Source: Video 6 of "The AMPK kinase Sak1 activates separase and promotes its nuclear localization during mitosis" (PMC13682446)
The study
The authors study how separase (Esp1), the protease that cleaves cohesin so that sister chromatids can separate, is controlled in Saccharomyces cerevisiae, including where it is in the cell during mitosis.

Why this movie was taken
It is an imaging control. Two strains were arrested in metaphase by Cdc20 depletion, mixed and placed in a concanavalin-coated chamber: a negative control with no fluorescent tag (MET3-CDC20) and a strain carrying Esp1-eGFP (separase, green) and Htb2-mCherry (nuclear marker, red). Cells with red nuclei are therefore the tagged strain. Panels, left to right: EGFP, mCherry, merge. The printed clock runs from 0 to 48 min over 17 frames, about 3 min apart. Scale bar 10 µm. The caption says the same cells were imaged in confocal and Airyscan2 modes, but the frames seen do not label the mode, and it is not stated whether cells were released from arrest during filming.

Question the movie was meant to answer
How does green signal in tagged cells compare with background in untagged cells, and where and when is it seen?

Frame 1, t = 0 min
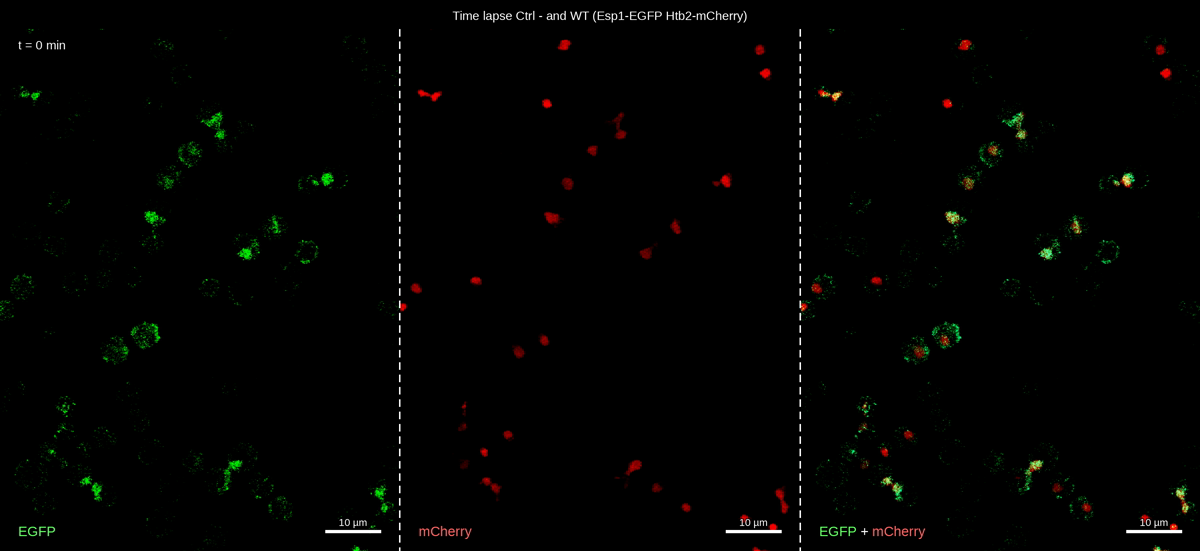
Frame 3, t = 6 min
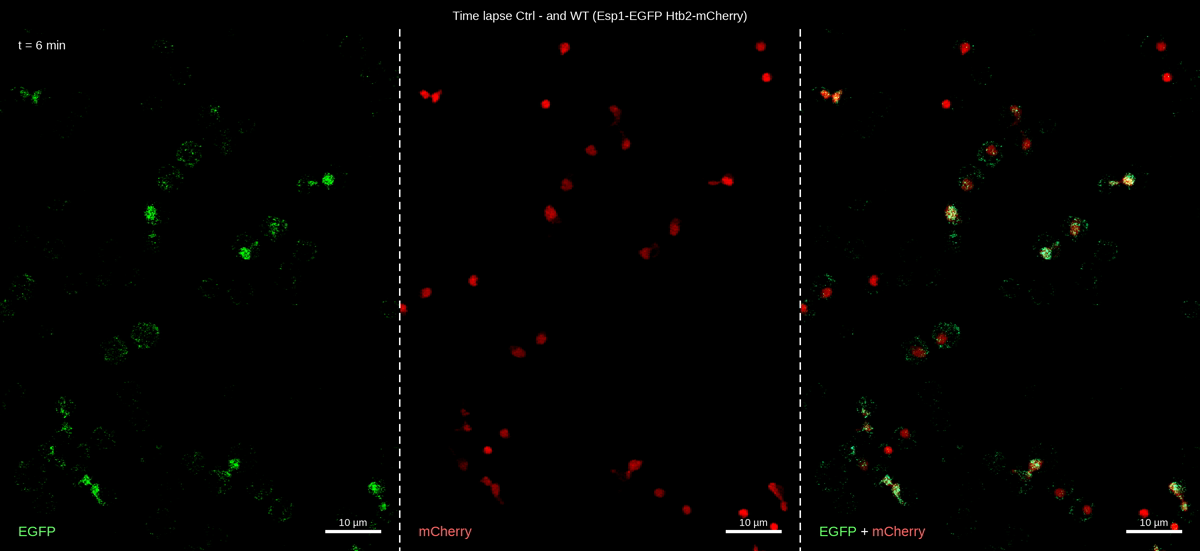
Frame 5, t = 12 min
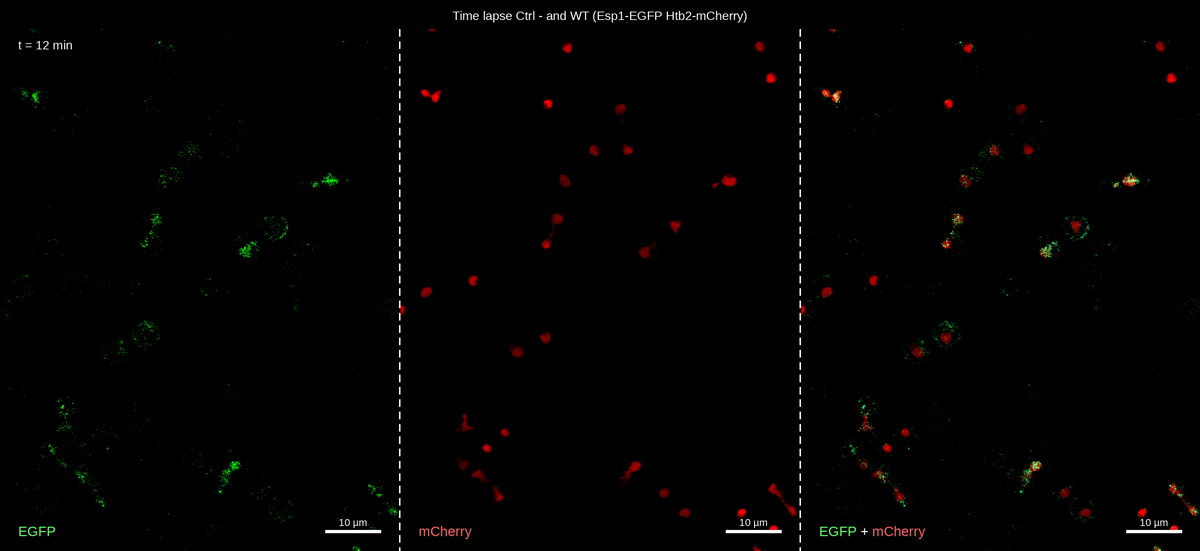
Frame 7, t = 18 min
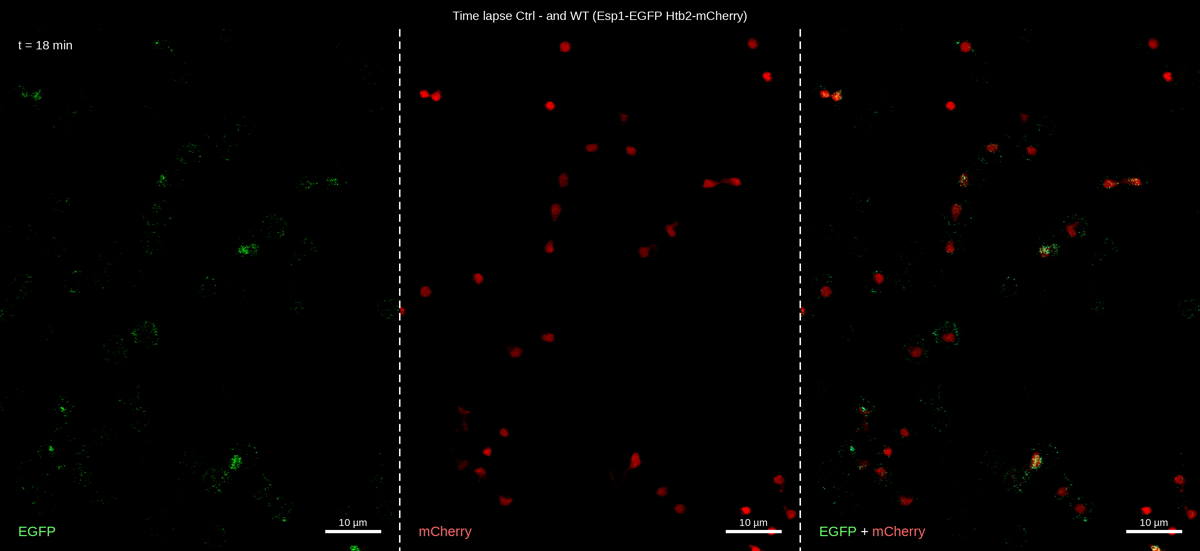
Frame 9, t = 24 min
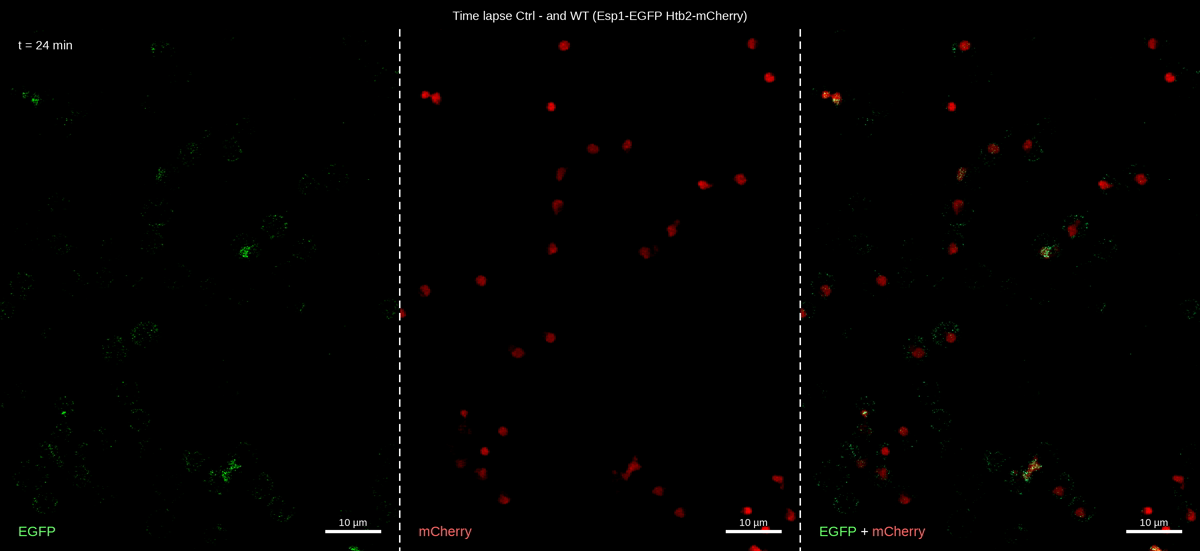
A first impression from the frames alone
Separase clears from the nucleus in step with spindle elongation, starting while chromatin lobes are still joined. Seen: in cells entering anaphase minutes apart, nuclear Esp1-eGFP is strong before separation, weakened but present on both lobes at about 5 µm, and low at about 7 µm. Several cells lose much of it while a thin Htb2 strand still joins the lobes. Htb2 stays bright and the undivided central nucleus keeps Esp1, so bleaching or focus alone does not explain it. Established: securin promotes nuclear Esp1 and is destroyed at anaphase onset, while yeast keeps its nuclear envelope. Inference: the nuclear separase window may be closed within minutes of cohesin cleavage, limiting further proteolysis or supplying Esp1 for cytoplasmic mitotic-exit functions.

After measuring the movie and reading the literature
Separase leaves yeast nuclei as chromosomes part
In six of six dividing yeast cells measured in this movie, the chromosome-cutting enzyme separase faded from the nucleus as the two chromosome masses pulled apart, in three of them clearly while the masses were still joined; the source paper already reports that nuclear separase falls in late anaphase.

Separase cuts cohesin inside the yeast nucleus, which stays closed during division. The first reader saw its green tag fade from each nucleus as the chromatin stretched. What cannot be tested should come first: no securin or spindle-pole marker is present, there is no z-stack, and I did not measure the securin-less cells one by one. Cause, destination and purpose of the fall are therefore not shown.

The fall itself is seen. The movie bleaches about eightfold, and both channels drop between frames 9 and 10, so I compared dividing nuclei with two undivided ones. Six of six dividers, chosen by eye, lose green beyond that reference, each at its own time: A in frames 1-3, B to E in frames 3-8 and F in frames 11-14. The nuclear-to-cytoplasmic ratio also collapses in the three cells checked, though noisily.

The timing needs correction. Much dimming at about 5 µm is bleaching. Half of the corrected signal is gone at about 6.1 to 8.6 µm of chromatin extent. Loss clearly begins while the masses are still joined in three of six (C, D, E), and only C is below half while joined, 0.38 at 7.1 µm. F keeps its signal until its lobes part. Chromatin extent is not spindle length.

The pattern repeats, with exceptions. In Video 1, two of three wild-type dividers clear; X keeps 0.57 at 14 µm, and an elongated reference nucleus of 6 to 8 µm shows no excess loss. In Video 2, four of four fall against the reference, but w4 does not fall by nuclear-to-cytoplasmic ratio, and in w3 the red marker dims alongside the green. There is no fixed length at which separase leaves.

Securin destruction is the likeliest cause, from established knowledge rather than from this movie. Cytoplasmic green does not clearly rise, and section-wide green falls in three SAK1-E50K cells. That could mean degradation, or dilution in a single section with a clipped black level.

The source paper already says the signal accumulates in metaphase and early anaphase and diminishes in late anaphase, with three-stage ratio and duration plots. Its figures were not available, so only legends and text were read. A reviewer asked for full tracks instead of bins. The two likeliest older precedents were not open; a worm study links securin loss to separase relocation.

Verdict: real, mostly repeatable and essentially reported. Only per-cell timing in six cells is added.

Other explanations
Bleaching alone (0.03): shared by all cells, but dividers fall far below undivided nuclei in the same frames. Against this dismissal: only two reference nuclei in Video 6, and they differ (frame 4: 0.73 and 0.93).
Focus or nuclear thinning as main cause (0.1): for, frame 9-10 step affects F, and red falls with green in Video 2 (w3, w4). Against, A-E lose green before that step with red at 0.76 or more.
Display clipping: exaggerates completeness; cannot create division-locked timing.
Degradation rather than exit (about 0.2): for, cytoplasm does not rise and section totals fall; against, one section and a clipped floor cannot conserve mass.
Loss of Cdk1 or Sak1 phosphorylation rather than securin (about 0.15): untested here; the paper says late decline is similar in SAK1-E50K.

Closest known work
Nearest: PMC13682446 (source; opened): same strain and same fall, binned into three stages. Left over here is only finer timing: half-loss at about 6.1-8.6 µm of chromatin extent in 6 cells, 3 of 6 losing signal while joined.
PMC10760073 (opened in passages; C. elegans meiosis): APC/C-mediated securin degradation controls separase relocalization at anaphase onset; differs in organism and in relocation to chromosomes and vesicles.
PMC5880407 (opened in passages; yeast): securin promotes Esp1 nuclear localization; Esp1 moves to the central spindle at anaphase onset; no nuclear-loss time course in the passages read.
Jensen 2001 (PMC2193664) and Agarwal and Cohen-Fix 2002 (PMC186323): likely precedents, attempted but not in the open collection, so untested.

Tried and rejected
Pooled component length against green in all six movies: confounded, since separated lobes count as short nuclei. Automatic trackers: 3 dividers in Video 6 and none in Video 1, after which the scripts stopped before Video 2; Videos 1 and 2 were measured in hand boxes. Video 2 uses two reference nuclei and u2 divides at frame 11, so later ratios (which rise above 1) are discarded. A cytoplasmic rise was tested and not found, with a clipped floor. A claim that loss always falls at 6-8 µm was dropped: D and w4 start earlier, F later, X and r2 do not obey it.

